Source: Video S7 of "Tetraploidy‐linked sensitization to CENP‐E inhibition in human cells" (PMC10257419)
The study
The authors compare how human HAP1 cells with different numbers of chromosome sets (ploidy) respond to drugs that disturb mitosis. They grow diploid and tetraploid cells together, add a drug and follow cell division by live imaging.

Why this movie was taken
It shows the diploid cells in the experiment with paclitaxel, a compound that stabilizes microtubules. The text gives 10 nM paclitaxel for this live imaging. Diploid cells stably express histone H2B-EGFP, which marks chromatin; the tetraploid cells in the co-culture carry H2B-mCherry instead. The file is a single greyscale panel, described as a maximum projection of the H2B-EGFP signal, taken with a 20x objective at 37 °C. There are 50 frames and no printed clock; the caption says playback is at 1500x real time, but the frame interval is not stated. Scale bar 10 µm. The match to this video rests on the supplied caption; no label in the frames confirms the drug.

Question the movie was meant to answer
How does a diploid cell go through mitosis in the presence of paclitaxel, how long does it take, and what happens to its chromosomes?

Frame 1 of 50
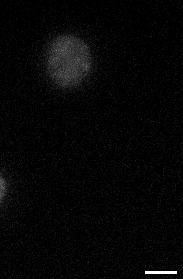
The diploid HAP1 cell at the centre of this experiment is still in interphase, with its chromosomes decondensed inside an intact nucleus. H2B-EGFP is built into nucleosomes, so it reports where the DNA is and how tightly it is packed. Here it fills a smooth oval about 14 by 16 µm, dim and nearly even, with no threads or clumps that would mark prophase condensation. A second H2B-EGFP nucleus lies mostly outside the field. Any tetraploid neighbours would be invisible in this channel, as are microtubules, centrosomes and cell outlines.

Normally, chromosomes condense, the nuclear envelope breaks down, and dynamic spindle microtubules capture the kinetochores and align the chromosomes at the metaphase plate. Unattached kinetochores keep the spindle assembly checkpoint active, which restrains APC/C; once all are attached, APC/C triggers cohesin cleavage and anaphase. Paclitaxel binds β-tubulin and stabilizes microtubules. In other cell lines, low nanomolar doses often produce multipolar spindles and missegregation, with mitotic delay of variable length, rather than a permanent block.

The movie therefore asks whether this cell can align its chromosomes, how long the checkpoint holds it, and whether it divides in two, divides abnormally, slips out undivided or dies. Nothing yet reveals a drug effect, as expected before a spindle is needed.

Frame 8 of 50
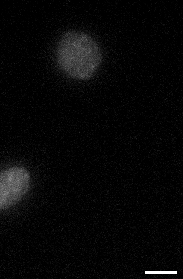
The upper diploid cell is still in interphase: its H2B-EGFP remains dim and evenly spread through a smooth nucleus about 14-15 µm across, with no chromatin threads or sharp rise in brightness to mark prophase. Small changes in outline do not amount to condensation, so this cell has not yet tested its spindle against paclitaxel.

The neighbouring diploid cell changes most, but in position. Its nucleus retreats slightly, then advances roughly 9 µm into the field, far more than the few micrometres the upper nucleus shifts, so drift alone cannot explain it. The cell is probably crawling, or repositioning its nucleus through actomyosin and microtubule-linked forces; without a membrane or cytoskeletal marker, these cannot be separated. Its nucleus is elongated and brighter than the upper one, yet shows no distinct chromosomes. Higher H2B-EGFP expression, more DNA after replication or somewhat denser chromatin could each explain that, so brightness alone does not place it nearer mitosis.

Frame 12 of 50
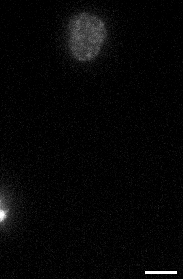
The neighbouring diploid cell has probably entered mitosis, making it the first here to need a spindle under presumed paclitaxel exposure. Its H2B-EGFP turns grainier at frame 9, breaks into clumps at frame 10, and is packed into an intensely bright mass by frames 11-12, with a small projection in the latter. Condensin-driven compaction, with Cdk1 activity and nuclear envelope breakdown, would explain this sequence. Apoptotic chromatin collapse could look similar, and most of the DNA lies outside the field, so neither alignment nor a drug-induced spindle defect can be judged. The earlier brightness may therefore have partly reflected approaching mitosis, though it could not show that then.

The upper diploid cell remains in interphase. Its nucleus shifts about 4 µm between frames 11 and 12 while the neighbour's chromatin moves the opposite way, arguing against simple stage drift. Its chromatin looks slightly more granular, perhaps early condensation or just sharper focus; it is not yet clear prophase.

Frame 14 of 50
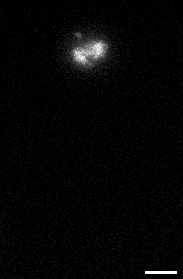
The upper diploid cell has entered mitosis, so its spindle is now being tested. Between frames 12 and 13 its even nucleus gives way to bright, clumped chromatin with no smooth nuclear border, so condensation and probably nuclear envelope breakdown fall within one frame interval. The faint granularity at frame 12 was therefore probably early prophase. Frame 13 is the starting point for timing this mitosis.

The chromosomes form two lobes joined by dimmer chromatin, with small pieces lying apart. By frame 14 the lobes are closer, their long axis has turned by roughly 60-70°, and one faint piece remains several micrometres away. This fits prometaphase with unaligned chromosomes rather than anaphase, since the lobes are not separating and no plate came first. Stabilized microtubules forming extra poles could divide chromosomes this way, but normal early prometaphase can also look irregular. Unattached kinetochores would keep the checkpoint active.

The neighbour's compact chromatin leaves the field by frame 14, so its fate is unknown.

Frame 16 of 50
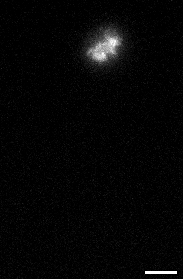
The chromosomes of the diploid cell gather into a plate-like arrangement but do not hold it as a clean metaphase, so the cell is still in mitosis with no sign of anaphase. At frame 15, H2B-EGFP forms a compact bar about 10 µm long and 3-4 µm thick, with flared ends and two faint pieces off one side. Its microtubules can therefore congress most chromosomes. By frame 16 the bar has turned by roughly 40° and become a broader, clumpy mass, and those pieces are no longer distinct.

The spindle may have rotated and tilted, exposing the plate obliquely in this projection, or alignment may have loosened. Flared ends fit extra poles pulling the plate into branches, as low-dose paclitaxel does in other cells, but spindle poles are not visible here. The outlying pieces are probably uncongressed chromosomes, whose kinetochores could keep the checkpoint active. Two chromatin sets are not separating, which supports the earlier prometaphase reading.

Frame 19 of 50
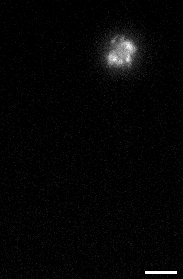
The diploid cell remains in mitosis, six frames after chromatin condensation became clear, and its chromosomes have not returned to a narrow plate or separated into two sets. The H2B-EGFP mass opens from a clumpy bar into a crescent at frame 17, then a rounded, granular cluster at frame 18. By frame 19 it has three brighter lobes around a dimmer middle and a small clump at one edge.

The cluster is about 10 µm across, close to the length of the bar at frame 15, so the spindle may have tipped until the plate is seen nearly face-on, with chromosomes ringed around its axis. This strengthens the tilt explanation, but the uneven lobes also fit a plate branched between extra poles, as stabilized microtubules can produce. Without a pole marker, the two cannot be separated. The chromatin also shifts about 5 µm, through spindle or whole-cell movement. In the same study's film of a DMSO-treated diploid cell, anaphase comes only four frames after chromosomes condense. If the frame interval is the same, this cell has already outlasted that unperturbed mitosis, as expected if its checkpoint is still active.

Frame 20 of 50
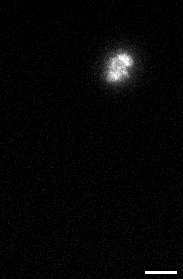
The diploid cell is still holding its chromosomes together in mitosis, seven frames after condensation became clear. Its H2B-EGFP cluster narrows from a rounded, three-lobed mass to an elongated one, about 10 by 6-7 µm, with two bright ends joined by a dimmer, partly ring-like middle. The main lobes stay roughly 6 µm apart, as in frame 19, and chromatin still bridges them, so this is not yet recognizable anaphase. The small edge clump is no longer distinct; it may have joined the main mass or be hidden in the projection.

The spindle has probably rolled, so a ring of chromosomes is now seen more obliquely. Rearrangement of a branched plate between extra poles, as paclitaxel can cause in other cells, remains possible. The whole mass also moves about 5 µm, suggesting displacement of the spindle or the cell, though stage drift cannot be excluded now that no neighbour provides a reference. Sustained checkpoint signalling would explain the continued cohesion, but is not measured here.

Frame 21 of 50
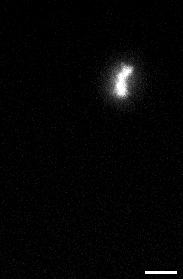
The diploid cell again has its chromosomes in a narrow plate, so its spindle can still hold nearly all of them in alignment eight frames after condensation became clear. The H2B-EGFP mass changes from a ring-like cluster 6-7 µm wide to a bright bar about 11 µm long and 3-4 µm thick, with no distinct outlying chromosomes. Its length hardly changes while its width halves and it brightens, as expected if a disc of chromosomes turns edge-on and more chromatin stacks along the line of sight. This strengthens the spindle-rolling explanation for frames 16-20, though tighter congression could contribute.

The plate is not straight: its upper arm bends by roughly 40° from the lower part. An additional pole pulling on one side, as paclitaxel produces in other cells, could cause this, but so could a warped bipolar plate. The chromosomes have not split into separating sets, so anaphase has not visibly begun; residual checkpoint signalling from a few poorly attached kinetochores is one possible reason.

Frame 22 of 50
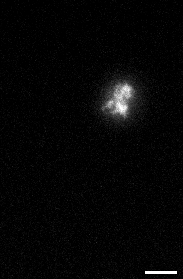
The diploid cell is still in mitosis nine frames after condensation became clear, but its chromosomes no longer form a compact plate. The bar of frame 21 opens into two main chromatin masses about 5 µm apart, plus a fainter arm reaching roughly 6 µm sideways from the lower mass. Chromatin still links all three, so I would not call this anaphase, although the start of an uneven, multipolar separation cannot be excluded.

Spindle rolling could again explain the broader, dimmer H2B-EGFP, since less chromatin then stacks along the line of sight while its total signal hardly changes. Rolling a flat, filled plate would not readily produce a side arm, but an uneven chromosome ring seen obliquely could, with the arm as part of its far rim. Together with the three lobes at frame 19 and the bent plate at frame 21, a plate branched between extra poles remains possible, as do chromosomes that lost alignment. One projection cannot separate these. The mass also shifts about 6 µm, perhaps with the spindle or whole cell, though stage drift remains possible.

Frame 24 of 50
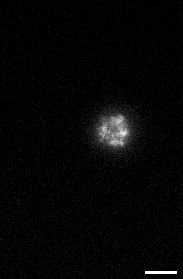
The diploid cell remains in mitosis eleven frames after condensation became clear, its chromosomes now arranged in a rounded rosette rather than dividing sets. The side arm and two masses of frame 22 merge at frame 23 into a broad, angular cluster, which by frame 24 is a ring of three or four clumps around a dimmer centre. The ring is about 10 µm across, close to the bar's length at frame 21, as expected if a chromosome disc or ring has turned face-on. The frame 22 arm was therefore probably part of a tilted ring. Extra poles or a monopolar spindle remain possible.

The wider, dimmer H2B-EGFP could suggest decondensation and mitotic slippage, but the coarse clumps and lack of a smooth nuclear border argue against it. The chromatin shifts about 10 µm, mostly between frames 23 and 24, probably with the cell, though stage drift is not excluded.

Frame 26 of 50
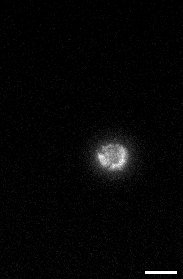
The diploid cell is probably still held in mitosis, thirteen frames after condensation became clear, with its chromosomes settling into a more even ring. The separate clumps of frame 24 give way to a coarser, notched cluster at frame 25, and by frame 26 to a nearly continuous H2B-EGFP rim, about 9 µm across, around a dimmer but not empty middle. This best fits a chromosome disc viewed along the spindle axis, with arms outward and microtubules occupying the centre. The even outline weakens the case for a strongly branched plate, although a monopolar spindle could look alike.

The smoother border makes slippage harder to dismiss than at frame 24. However, the rim brightens rather than fades, and the mass remains far smaller than the interphase nucleus, so decondensation is not evident. Early apoptotic chromatin can also form a ring, but no fragments appear. The chromatin moves about 4 µm per frame in one direction, perhaps with the whole rounded cell, or by stage drift. No anaphase is visible, consistent with continuing checkpoint activity.

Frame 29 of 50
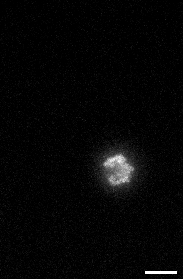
The diploid cell is still in mitosis sixteen frames after condensation became clear, with its chromosomes ringed around a dimmer centre but not stably arranged within that ring. The nearly closed H2B-EGFP rim of frame 26 becomes notched and lumpy at frame 27, evens out at frame 28, and by frame 29 is a C with a gap on one side and blunt projections around its edge. Its width stays near 9-10 µm, so chromosomes are shifting within the ring rather than separating into sets.

The return of coarse, projecting chromatin weakens the slippage reading that the smooth border at frame 26 had left open, and no fragments suggest death. Persistence of the ring fits a spindle now held roughly along the viewing axis, or a monopolar one. The gap could come from slight tilt, or from chromosomes drawn aside by an extra pole, as paclitaxel can produce in other cells. Such unstable attachments would probably keep the checkpoint active. The chromatin moves only about 4-5 µm over three frames, slower than before.

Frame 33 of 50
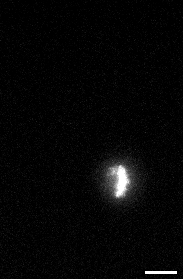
The diploid cell still holds its chromosomes in mitosis twenty frames after condensation became clear, and its spindle again has most of them in a plate. The H2B-EGFP ring narrows through a two-lobed mass at frame 30 to a bright bar at frame 31. The bar broadens slightly at frame 32, then by frame 33 is about 10 µm long and only 3-4 µm thick. Its length still matches the ring's width, so a chromosome disc has probably rolled edge-on. Such a thin plate makes a monopolar spindle unlikely and, being densely packed, argues against slippage.

The plate is not clean: it bows slightly, and a dim clump protrudes about 3 µm from one side near its upper end. This clump is probably a few uncongressed chromosomes, or a small plate branch drawn toward an extra pole, as paclitaxel can produce in other cells. Unstable attachments there could sustain the checkpoint. No second chromatin set is separating, so anaphase has not visibly begun.

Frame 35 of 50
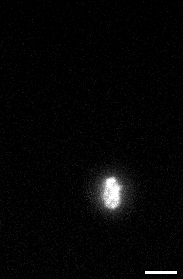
The diploid cell remains in mitosis twenty-two frames after condensation became clear, with its chromosomes in a single mass and no distinct outlier. The clump beside the plate at frame 33 is no longer separate by frame 34, when the H2B-EGFP bar has turned by roughly 15° and widened on one flank. Those chromosomes have probably congressed or been drawn back into the plate, although rotation could have hidden them against it. Either way, a lasting plate branch held by a strong extra pole is now less likely.

By frame 35 the bar is still about 10 µm long but has widened to 5-6 µm, brighter along one side and grainier along the other. A plate rolling away from edge-on, as seen before, explains this best. Very early anaphase would also broaden it, but no gap divides two sets. If the last kinetochores have attached, checkpoint signalling could now fall; the movie does not yet show this.

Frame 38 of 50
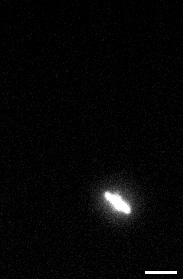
The diploid cell is still in metaphase-like arrest twenty-five frames after condensation became clear, with its chromosomes back in one tight plate. The wide, grainy mass of frame 35 shows an uneven notch and a bright knob at one end at frame 36. By frame 37 it has narrowed to a dense H2B-EGFP bar about 10-11 µm long and 3-4 µm thick. That return to a thin plate rules against frame 35 being early anaphase and again fits a chromosome disc rolling edge-on.

The plate also swings by roughly 50° up to frame 37, then barely turns by frame 38. The spindle has perhaps steadied, although two similar frames are weak evidence. No separate chromosomes are visible, only a slight bulge on one flank, so a persistent branch toward an extra pole looks less likely. Apparent alignment does not prove correct attachment: paclitaxel-stabilized microtubules could leave some kinetochores with weak tension or unstable attachment, sustaining the checkpoint and restraining APC/C. Saturated signal could hide small defects within the plate.

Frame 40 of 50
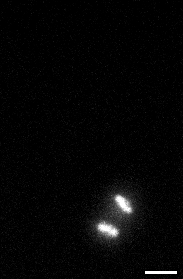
The diploid cell has entered anaphase and is separating its chromosomes into two sets, 26 to 27 frames after condensation became clear. At frame 39 H2B-EGFP still forms one dense plate about 10 µm long; by frame 40 two bars, each about 7 µm long, lie roughly 9 µm apart. The checkpoint has presumably been satisfied, or at least overridden, letting APC/C trigger securin destruction and separase cleave cohesin. Despite the presumed paclitaxel, the spindle can still drive two-way segregation, which argues against mitotic exit without segregation and a persistent strong third pole. Transient extra poles remain possible: in other human cells, spindles made multipolar by microtubule drugs can focus into bipolar ones before anaphase (PMC10602348).

The sets look similar in size, with no distinct laggard or bridge between them, but a single missegregated chromosome could escape notice. They tilt by about 25-30° relative to each other, probably through spindle bending or uneven forces. In the same study's film of a DMSO-treated diploid cell, anaphase begins only four frames after chromosomes condense. If the frame interval is the same, this mitosis is six to seven times longer, a clear delay for this cell.

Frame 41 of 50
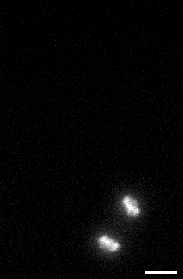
The diploid cell carries its two chromosome sets further apart and is now in late anaphase, perhaps entering telophase. The distance between them grows from about 9 to nearly 14 µm in one frame, with no H2B-EGFP bridge or lagging piece between them. Spindle elongation (anaphase B), in which antiparallel midzone microtubules slide apart and cortical dynein pulls on astral ones, probably drives much of this. So any paclitaxel stabilization has not prevented poleward separation here.

Each set stays about 7 µm long but thickens from roughly 3 to 4-5 µm and dims slightly, the upper one being fainter on its pole-facing side. Falling Cdk1 activity could be starting decondensation, but a tilt of each disc would look similar. The sets remain similar in size, arguing against gross missegregation, though not single-chromosome errors. The faint glow between them fades, which their wider spacing alone could explain; without a membrane marker, cleavage cannot be judged.

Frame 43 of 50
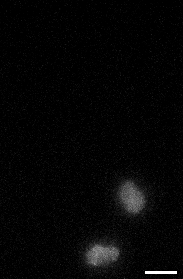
The diploid cell is leaving mitosis: both chromosome sets decondense into daughter nuclei, as expected when Cdk1 activity falls, condensins release and nuclear envelopes reassemble around the chromatin. H2B-EGFP dims sharply by frame 42 and further by frame 43, while the sets swell from about 7 by 4-5 µm to roughly 10 by 7 µm. Because both broaden and fade together over two frames, decondensation now explains the slight thickening at frame 41 better than disc tilt.

The upper nucleus has a notch on its pole-facing side at frame 42, where a centrosome often indents a reforming nucleus, and is a smooth oval by frame 43. The lower one has a shallow notch facing its sister, perhaps mild lobing from uneven reassembly. Both are similar in size, without a visible micronucleus or bridge, though small ones could be missed.

The nuclei move from about 14 to 20 µm apart, probably through cleavage and daughter-cell spreading as well as residual spindle elongation; completed cytokinesis cannot be confirmed without a membrane marker.

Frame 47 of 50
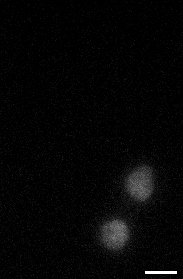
The diploid cell has completed mitotic exit, and its two daughter nuclei are settling into early G1. Their H2B-EGFP grows dimmer and more even as each nucleus fills out to roughly 9-11 µm across, probably as imported proteins and relaxing chromatin expand it; both remain smaller than the mother's 14-16 µm nucleus. The lower nucleus loses its sister-facing notch by frame 45 and is nearly round by frame 47, so the lobing at frame 43 was transient rather than a lasting deformity.

The nuclei reach about 21 µm apart at frame 44, then draw back to about 18 µm. With the spindle presumably disassembled, nuclear recentring as the daughters spread probably drives this approach. Failed cytokinesis could also let nuclei come together, and no membrane marker excludes it. Both nuclei also move several micrometres in the same direction, by crawling or stage drift.

No micronucleus or bridge is visible, which supports broadly balanced segregation despite the long mitosis, though single-chromosome errors would be missed.

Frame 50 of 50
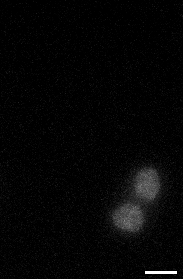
The two daughter nuclei, now in early G1, draw together until their edges almost touch, but they stay separate. Their centres close from about 18 to 15 µm by frame 48, hold there at frame 49, then reach 12 µm. The lower nucleus travels most of this, about 6-7 µm against 2-3 µm for its sister, so stage drift cannot explain the approach. Dynein-linked recentring or daughter-cell crawling probably drives it. The daughters of a DMSO-treated diploid cell in the same study also part to about 22 µm and then close to 16 µm, so the approach itself is no sign of failed division. Regression of the cleavage furrow, leaving one binucleate cell, still cannot be excluded without a membrane marker.

H2B-EGFP stays even, with no visible micronucleus or fragments. The upper nucleus briefly elongates at frame 49, probably through passing force or tilt.

This cell therefore spent 26-27 frames between visible condensation and anaphase, repeatedly rearranging its plate, then segregated its chromosomes into two similar sets. The DMSO-treated cell took about four frames, so delay by paclitaxel is likely if the frame interval is shared, though this compares one cell with one. Small chromosome gains or losses would be missed.

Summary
A dividing cell condenses its chromosomes, aligns them on a microtubule spindle, and separates sister chromatids once the checkpoint allows APC/C to act. Paclitaxel stabilizes microtubules, which can disturb spindle poles and kinetochore attachments. H2B-EGFP shows only the chromatin side of this. The followed diploid cell is in interphase until frame 12, then has clearly condensed chromosomes at frame 13, with scattered pieces. Its chromosomes form a rough plate at frame 15, then appear as lobed clusters (frame 19), a bent plate (21), rings (24-29, most even at 26) and plates again (31-33). The spindle was probably rolling, with transient misalignment. A side clump at frame 33 is no longer separate at 34. A tight plate at frames 37-39 precedes anaphase by frame 40. The sets decondense over frames 42-43 and form two similar nuclei, almost touching at frame 50. A neighbour probably entered mitosis at frames 10-12 but left the field. Times stay in frames because the interval is unstated.

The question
The movie answers partly. This diploid cell passes through a prolonged mitosis and segregates its chromosomes two ways: 26-27 frames separate clear condensation (frame 13) from anaphase (between 39 and 40). A DMSO-treated diploid cell filmed for the same study, at the same stated playback speed, takes about four. If the frame interval is shared, that is a six- to sevenfold delay. Alignment was unsteady (frames 15-35) before a tight plate formed (37-39). Frames 40-43 show two similar sets without a visible bridge, laggard or micronucleus, so gross missegregation, death and exit without segregation are unlikely here. Transient extra poles that later focused into two, as microtubule drugs cause in other human cells (PMC10602348), would fit but are not visible. The duration in minutes cannot be read, and single-chromosome errors and failed cytokinesis remain unresolved. One cell against one control cannot represent the population.

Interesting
1. The spindle probably rolls repeatedly: a bar and a ring of similar width alternate until frame 37. A diploid cell held in mitosis by the CENP-E inhibitor GSK-923295 in the same study flips between disc and bar even faster, without paclitaxel. Rolling may therefore belong to any long mitosis in these rounded cells, rather than to altered astral microtubules. Fairly sure of rolling, unsure of cause. Test: 3D imaging of tubulin and centrosomes in both drugs, plus dynein or LGN perturbation.

2. The mitotic chromatin travels about 33 µm between frames 19 and 26, far beyond expected spindle movement within one cell. The chromatin of the GSK-923295-arrested cell stays within a few micrometres for over 40 frames, so such travel is not inevitable in a long mitosis. The rounded cell may have lost adhesion and been displaced; stage drift is a serious alternative. Low confidence. Test: membrane and adhesion markers with fiducial beads.

3. The daughter nuclei close from about 21 µm apart (frame 44) to 12 µm (frame 50). The DMSO-treated daughters also close, from about 22 to 16 µm before their film ends, so recentring or crawling after a normal division is likeliest. Furrow regression would leave a binucleate cell with doubled chromosome content, confusing a ploidy comparison, and is not excluded. Test: membrane and midbody markers, followed through the next mitosis.

